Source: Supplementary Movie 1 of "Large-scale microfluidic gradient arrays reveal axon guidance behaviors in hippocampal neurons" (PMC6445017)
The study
The authors build an array of 1024 open microfluidic chambers, culture single dissociated hippocampal neurons from embryonic day 18 mice in them on a poly-D-lysine and laminin surface, and follow axon growth in a gradient of netrin-1, a secreted guidance protein.

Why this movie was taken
It is an example of one neuron in one chamber, filmed by phase contrast with no fluorescent marker shown. The chamber is about 200 µm wide and 300 µm long, with a row of microjets along its left and right sides. Only culture medium flows from both sides for the first 2 h; netrin-1 then enters from one side. In the last frame a label and white wedge mark the netrin-1 gradient, with the thick end (high) at the left. Gradients were started about 24 h after plating. One frame every 30 min for 12 h; clock in h:min, 00:00 to 12:00. Scale bar 50 µm.

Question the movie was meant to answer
How do the neuron's processes and their growing tips behave before and during the netrin-1 gradient, and does their direction change relative to it?

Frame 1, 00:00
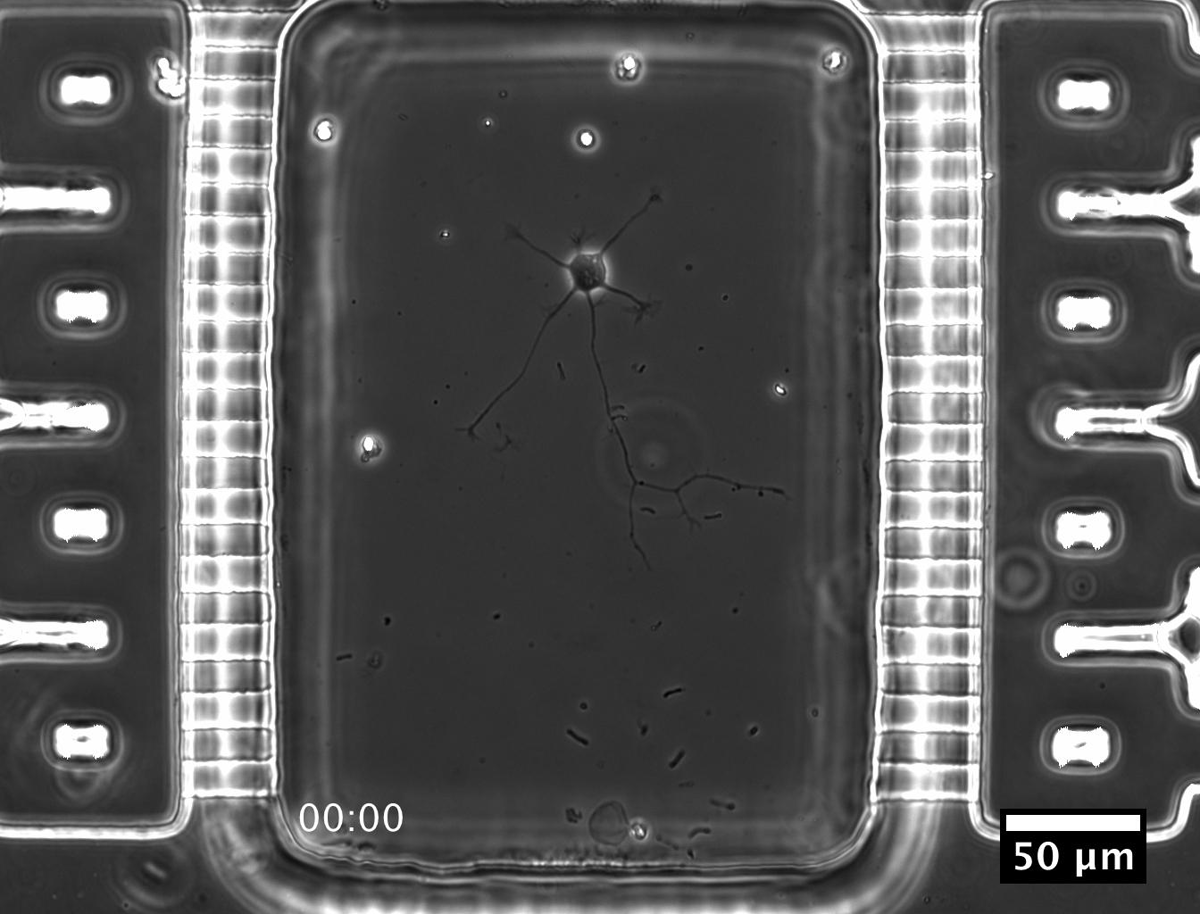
A single embryonic hippocampal neuron is establishing its polarity, with no neighbouring neuron in the chamber to contact or guide it. Each process ends in a growth cone, where actin polymerisation pushes out filopodia and lamellipodia, adhesion to laminin gives traction, and microtubules advance behind to consolidate new length. In other work, netrin-1 steers this machinery through receptors: DCC usually mediates attraction, while UNC5 with DCC can mediate repulsion, and laminin or low cAMP can shift the response toward repulsion. The experiment asks which way this cell's tips turn, first in plain medium and then with netrin-1 higher on the left.

About a day after plating, the rounded, phase-bright soma bears several short processes, a longer unbranched one of roughly 60 µm toward the lower left, and one clearly dominant process running down the chamber. This last is probably the axon, which would place the cell at the stage when one neurite has outgrown the others. It has already forked: one branch continues downward, while the other extends rightward, away from the future source, and forks again. Small splayed tips on several processes suggest active growth cones. No netrin-1 is present yet, so this layout reflects intrinsic growth and the substrate, and is the baseline for later turning.

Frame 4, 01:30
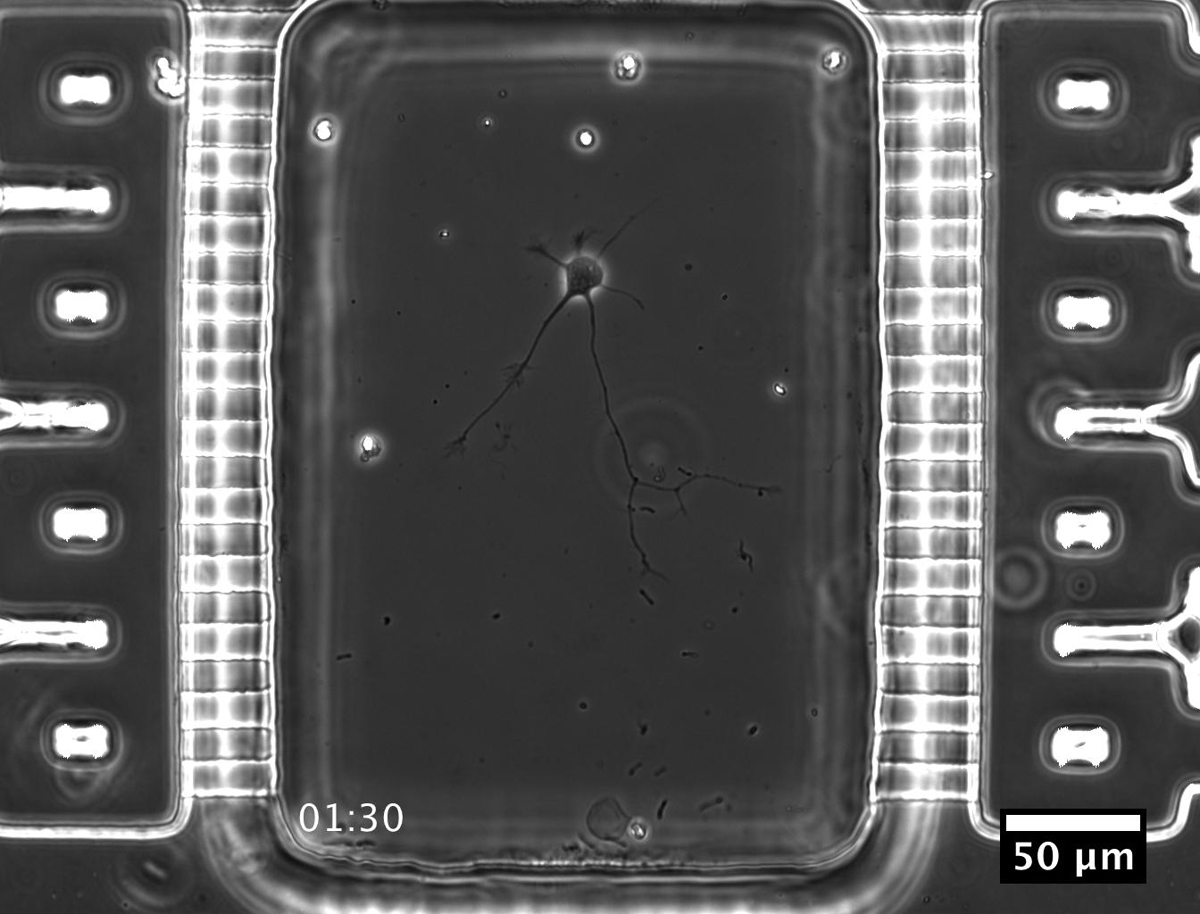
The neuron is moving growth material between its processes rather than extending them all at once. At 00:30 the lower-left process thickens along its shaft. By 01:00 it is slim again and the upper axon-like process has thickened, and at 01:30 a fan of fine protrusions sits midway along the lower-left shaft, with a thicker shaft behind it. These look like actin waves, growth-cone-like patches that in other hippocampal cultures travel outward at 2–3 µm per minute. Some studies find bursts of growth when they arrive (PMC4805541); others find a brief tip retraction and no net gain (PMC5741660). At that speed, 30-min sampling could miss most of a wave's journey, so its direction is inferred.

The lower-left tip gains roughly 8 µm. The downward branch advances about 7 µm in the first half hour, but by 01:30 it has slipped back about 5 µm, so the thickening of its parent shaft at 01:00 is not followed by extension here. The rightward branch barely moves. The upper-left neurite shortens, and the two short right-hand neurites lose their broad tips. All this precedes netrin-1, so the lower-left advance is not attraction, and later leftward growth must be judged against it.

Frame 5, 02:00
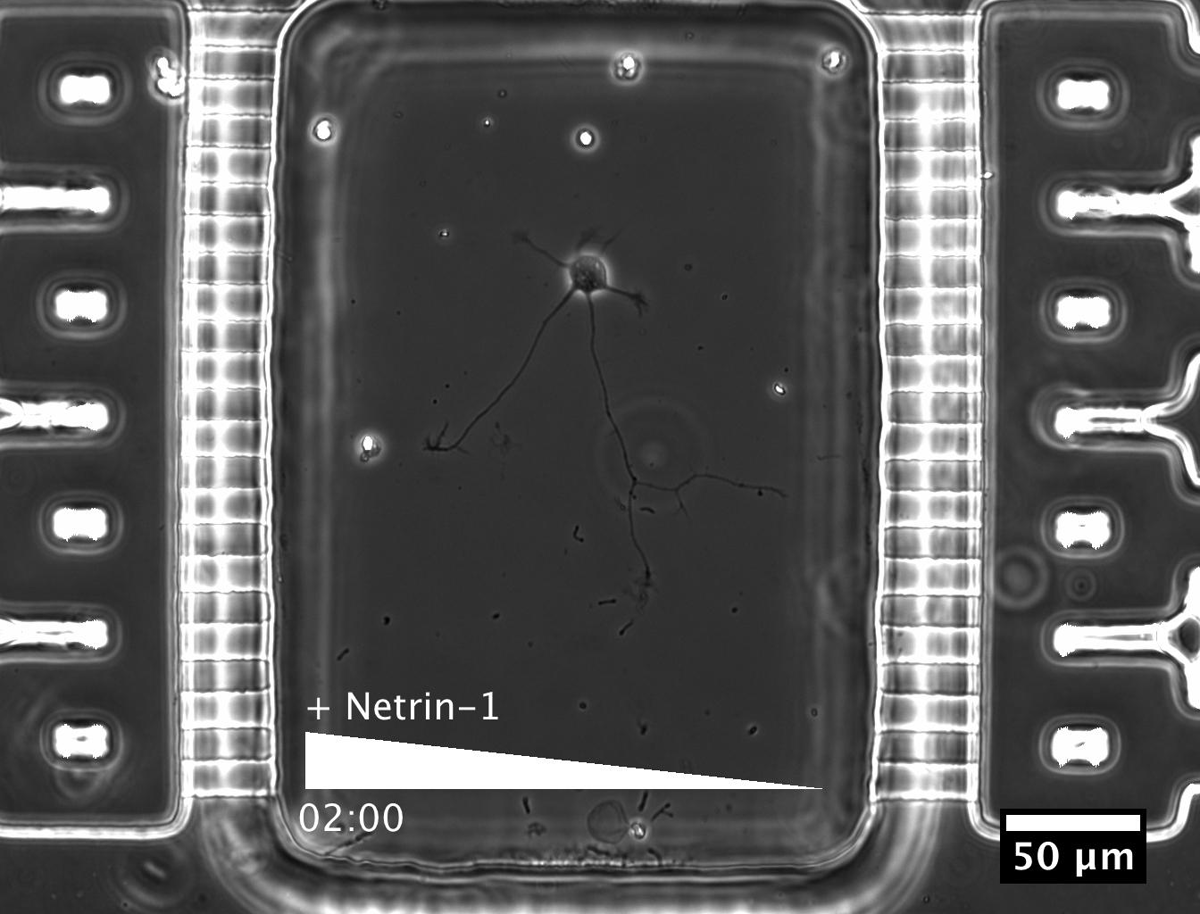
The lower-left process has a burst of growth while a short neurite on the opposite side collapses. The fan of protrusions midway along the lower-left shaft at 01:30 is gone, the shaft is smooth, and the tip has become a broad growth cone with several long filopodia. This fits the actin wave suggested earlier having reached the tip, which would need at least about 1.3 µm per minute, and probably bringing actin and associated proteins. The tip has advanced roughly 9 µm and its last stretch now bends sharply left.

That bend points toward the future high-netrin side, but the label appears only now, so almost all of the turn belongs to the medium-only period. It is probably spontaneous exploration, and later leftward growth here could simply continue it.

The upper-right neurite shrinks from about 29 µm to a stub of about 10 µm, with a faint strand left ahead of it, so one process gives up far more length than the lower-left tip gains. The lower right-hand neurite regains a broad tip and the upper-left one re-extends. The downward branch's tip remodels with little net gain, and the rightward branch adds only a few µm.

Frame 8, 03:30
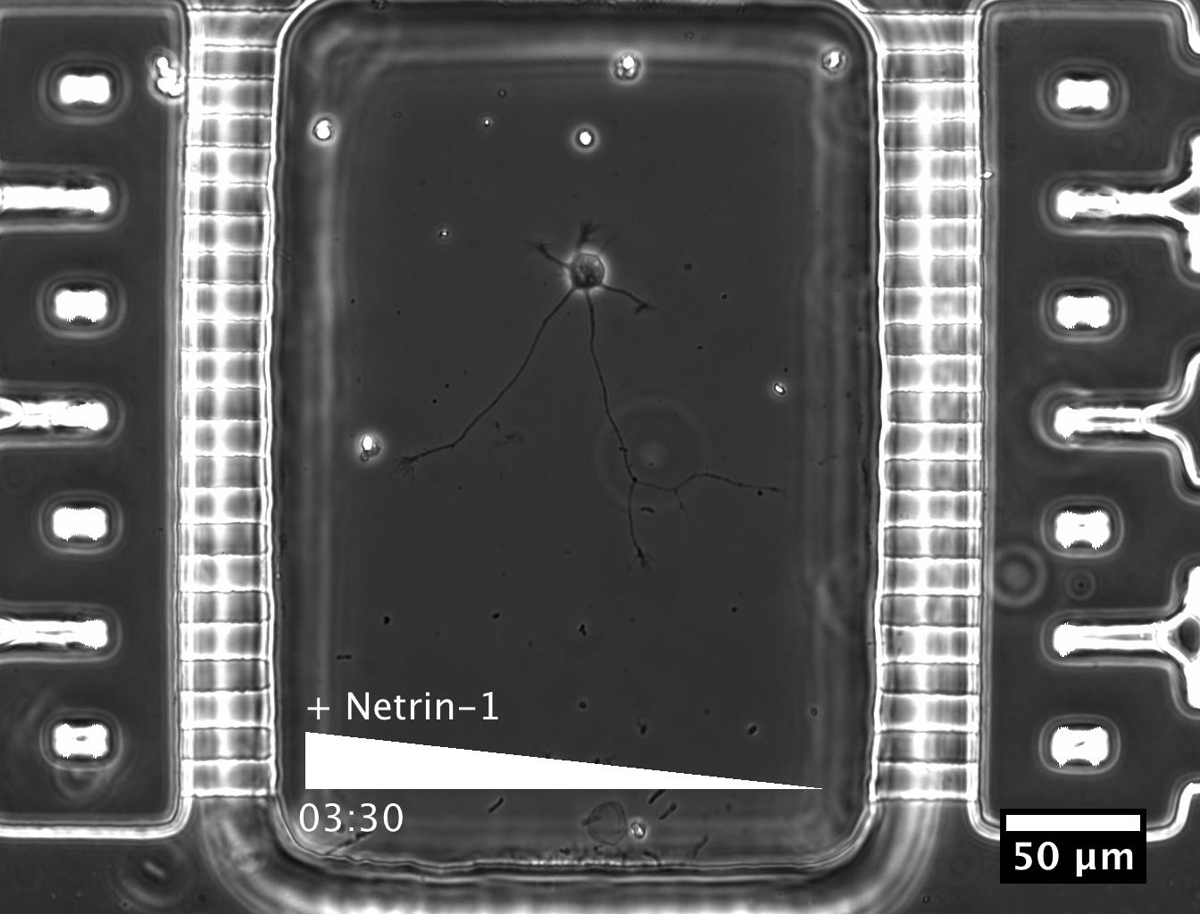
The lower-left process keeps growing toward high netrin-1, but it neither speeds up nor turns more sharply, so its advance does not yet need attraction to explain it. The tip gains roughly 11 µm in 90 min, slower than its burst just before 02:00. Its nearly straight-left bend relaxes into a left-and-downward course, and its growth cone narrows by 03:30. Microtubules are probably consolidating the new shaft behind a cone whose actin surge is fading.

The downward branch withdraws over the first hour, then by 03:30 regains a small splayed tip a little further out, ending about 8 µm short. The rightward branch stalls. Netrin-1 could favour the high-side process, but competition for limited material would look the same, and both branches were already slow or paused.

The short neurites do not share one course. The upper-left one shortens and ends with a splayed tip, while the upper-right one, which collapsed just before netrin-1, stays a thin stub of about 10 µm. Such exploration persists in netrin-1.

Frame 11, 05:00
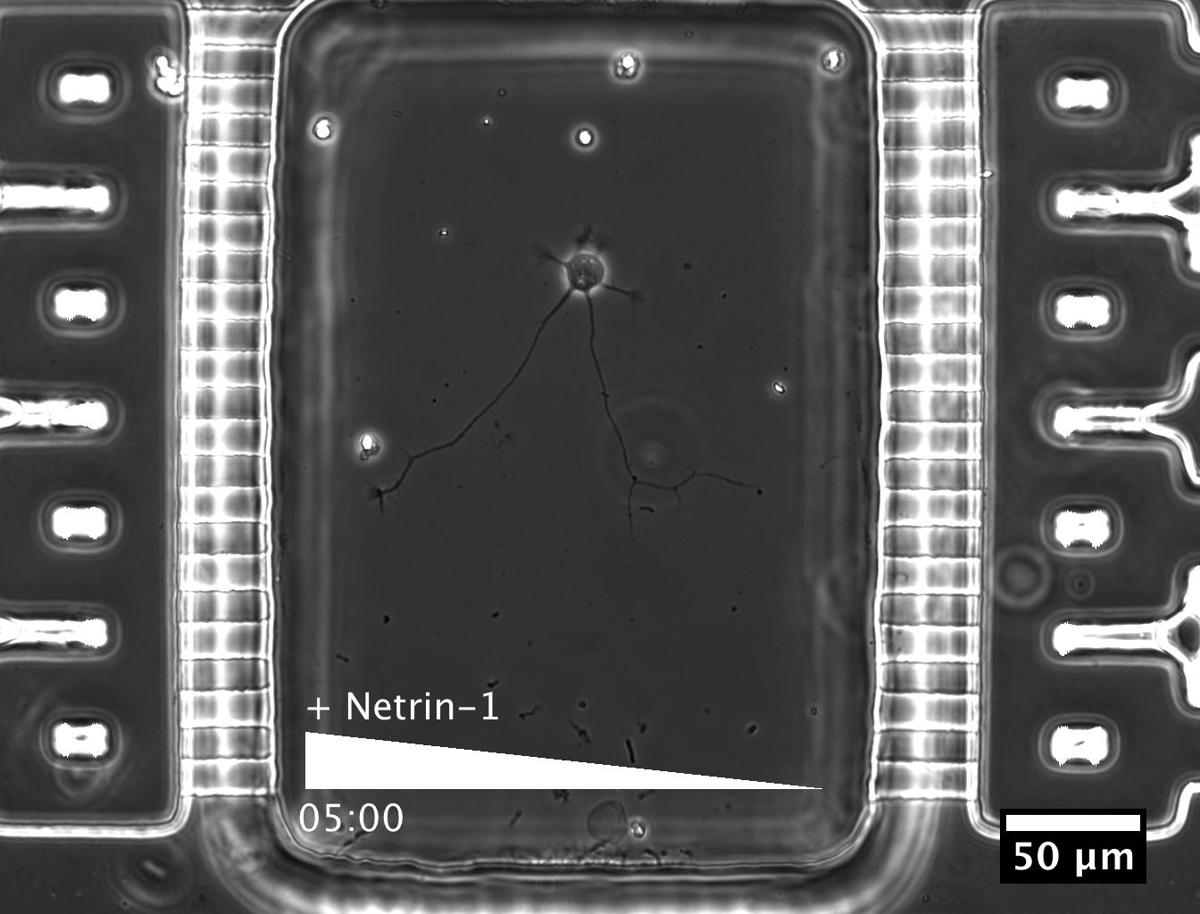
The neuron is shifting growth toward its lower-left process while the forked, presumed axon loses ground. At 04:00 the lower-left shaft is thickened from the soma to a tuft of fine protrusions well short of its tip; by 04:30 it is smooth again and ends in a splayed growth cone. This repeats the earlier sequence and fits an actin wave reaching the tip before a burst. The tip gains about 15 µm overall, mostly after 04:00.

Its steering is not simply up-gradient: the cone turns almost straight down at 04:30, then swings left-and-down by 05:00. Netrin-1 attraction could contribute to the second turn, but exploration could produce both, and a particle beside the first bend may have deflected the cone.

The downward branch retracts, re-extends and retracts again, ending about 10 µm shorter. The rightward branch thins and withdraws about 10 µm without a splayed growth cone at its end, so its outer stretch is being taken back. Retraction of both branches fits competition for material as well as a netrin-1 effect, and makes the axon's identity less certain.

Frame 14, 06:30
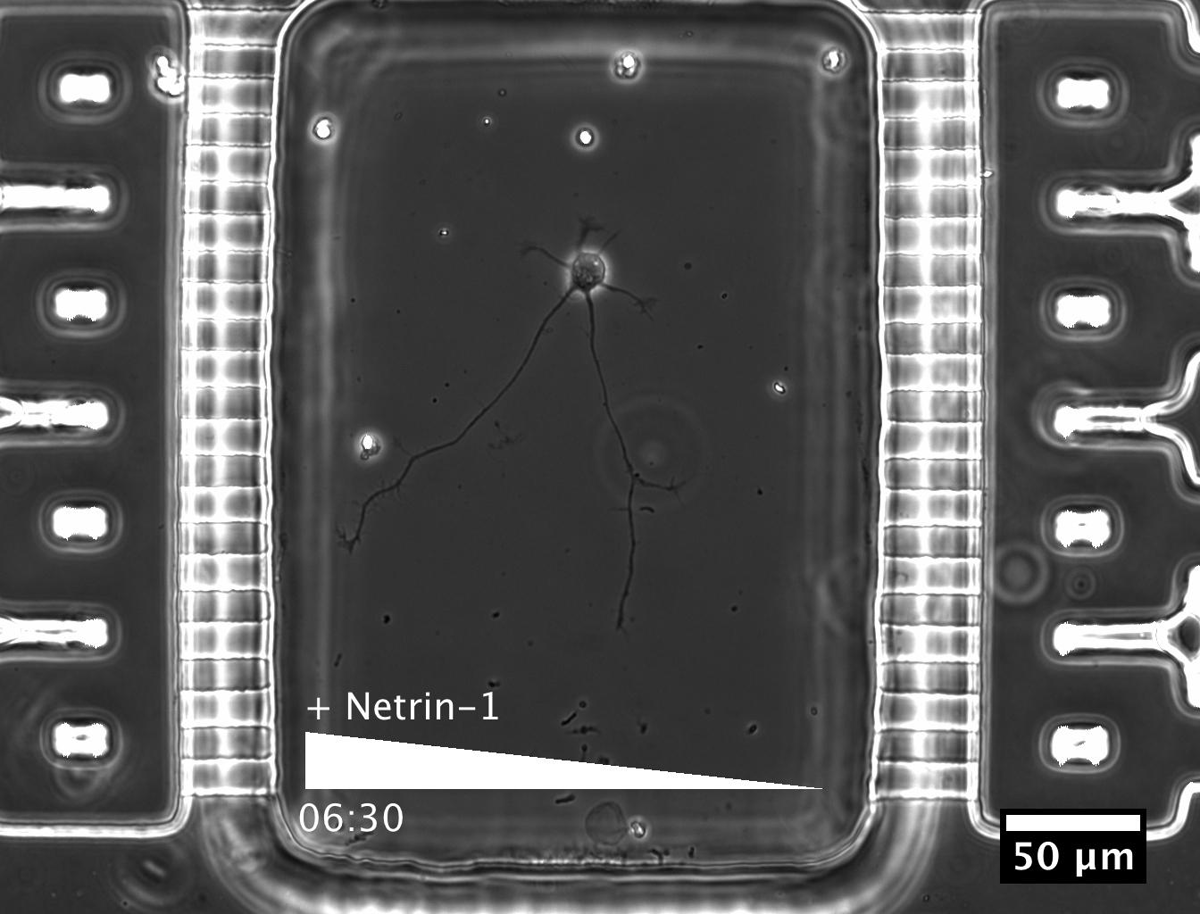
The neuron sends a growth burst down the forked process while sacrificing its other branch. By 05:30 the downward branch has gained about 27 µm, roughly 0.9 µm per minute, and carries a splayed growth cone. It adds only a few µm by 06:00, then pauses with a narrow tip. Over the same first half hour the rightward branch loses over 20 µm, its whole outer stretch back nearly to its fork, and by 06:30 it is a short stump. What triggers the burst is not visible: the parent shaft shows no tuft of protrusions at 05:00, though a wave could have passed between frames.

The losing branch lies on the low-netrin side, but sister-branch competition could explain this, and the winner grows mostly across the gradient.

The lower-left process also gains over 20 µm, so the downward burst does not come at its expense. Its shaft is thicker at 05:30 with fine protrusions behind the tip. Its broad cone first heads left and down, then turns mostly downward by 06:30 as it nears the chamber's side wall. This argues against simple steering up-gradient, and contact with the wall margin might contribute.

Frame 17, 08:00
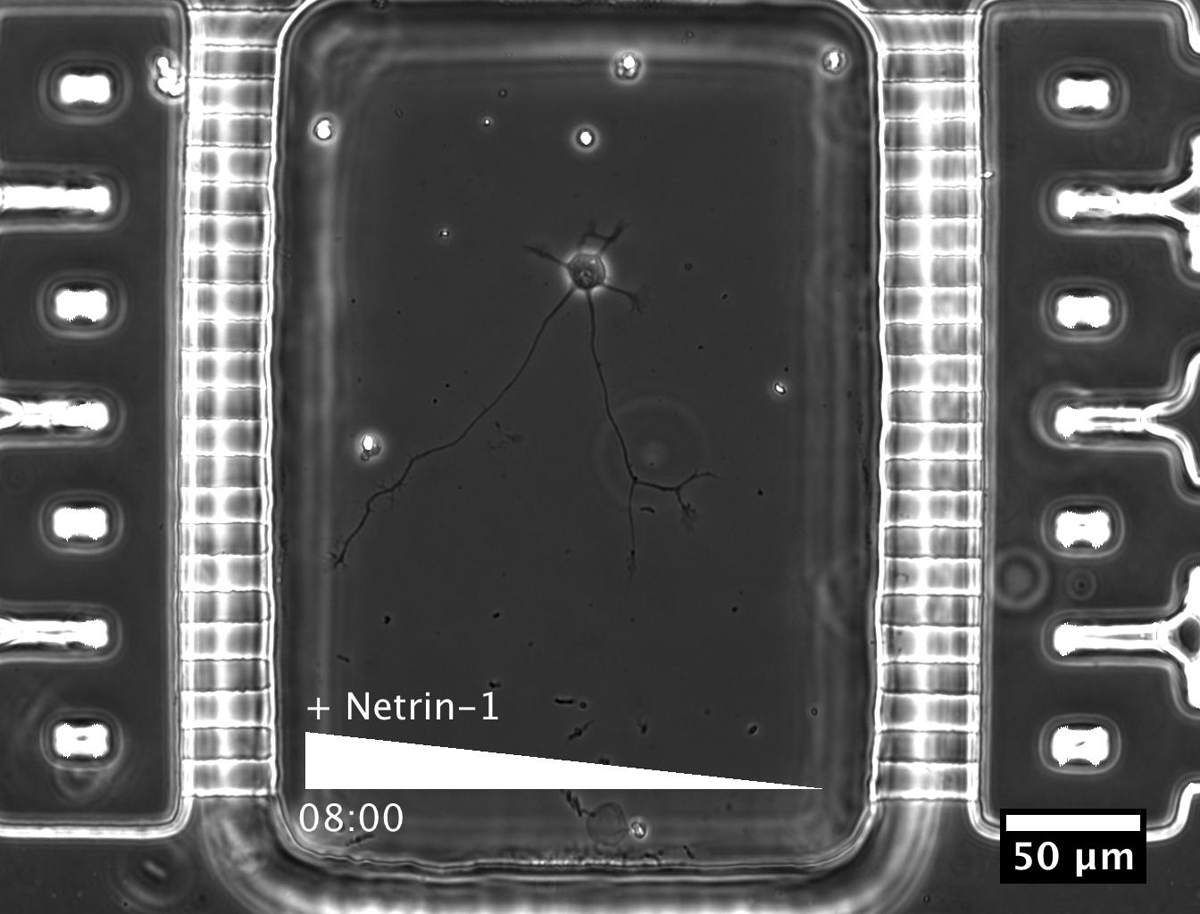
The forked process reverses the contest between its two branches: the downward winner of the last interval now shrinks while the rightward loser regrows. By 07:00 the rightward branch has already put out fresh splayed tips, with the downward branch only a few µm shorter. The main swing comes by 07:30, when the downward branch has lost nearly 20 µm and thinned, leaving a faint strand, and the rightward branch has lengthened, thickened and forked again. By 08:00 the exchange has slowed. The opposite changes suggest that membrane, tubulin and actin are shared at the branch point, probably with microtubules or transport favouring one branch at a time.

Because the regrowing branch heads down-gradient, its earlier collapse is unlikely to have been a lasting netrin-1 effect. Repulsion could aid regrowth, but competition alone explains both swings.

At 07:00 a tuft of protrusions sits midway along the lower-left shaft, probably another actin wave, yet this process gains only about 7 µm, so a wave need not bring a burst. At 07:30 its cone briefly splits into a broad left lobe and a downward prong, then by 08:00 follows a left-and-down course without a decisive up-gradient turn.

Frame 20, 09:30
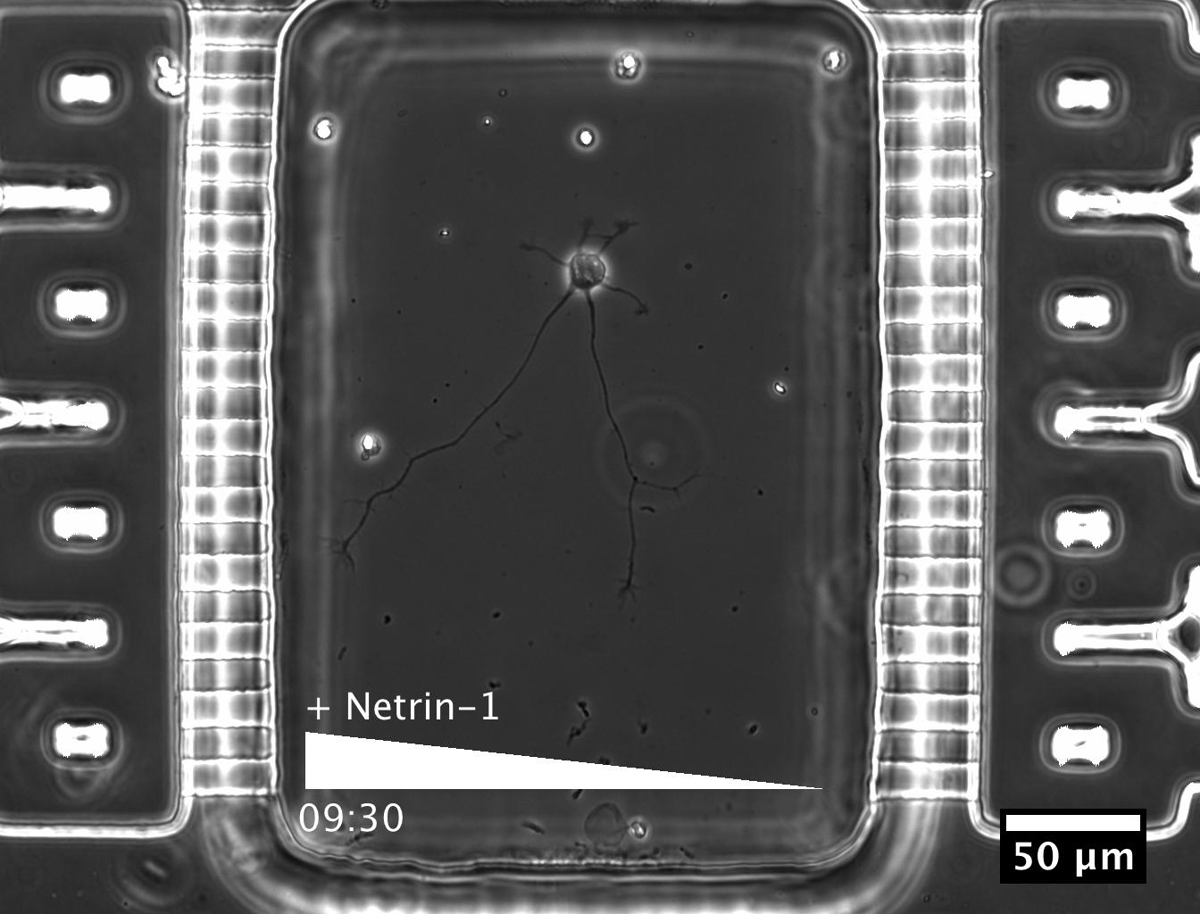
The sister branches swing again, this time back toward the downward one, so material sharing at the fork continues without settling on a direction. By 08:30 the rightward branch has thinned and its lower fork has shrunk, while the downward branch has gained about 7 µm and the parent shaft has thickened just above the fork. At 09:00 the rightward branch regains broader tips as the downward one slips back slightly. By 09:30 the rightward branch is thin again, and the downward branch has advanced a few µm into a splayed growth cone. Opposite changes in neighbours this close favour competition over netrin-1, which should change slowly.

The lower-left process, nearest the source, has stopped advancing but still steers. At 09:00 its cone has withdrawn its downward prong, about 6 µm, and points almost straight left, up-gradient; by 09:30 it is splayed again, with fine protrusions to the left and a longer prong downward. A fine side protrusion also reaches left from the shaft. Attraction could bias the left swing, but it lasts no more than an hour here. The tip now lies at the margin of the chamber's side wall, so the stall may be a physical limit rather than a response to high netrin-1.

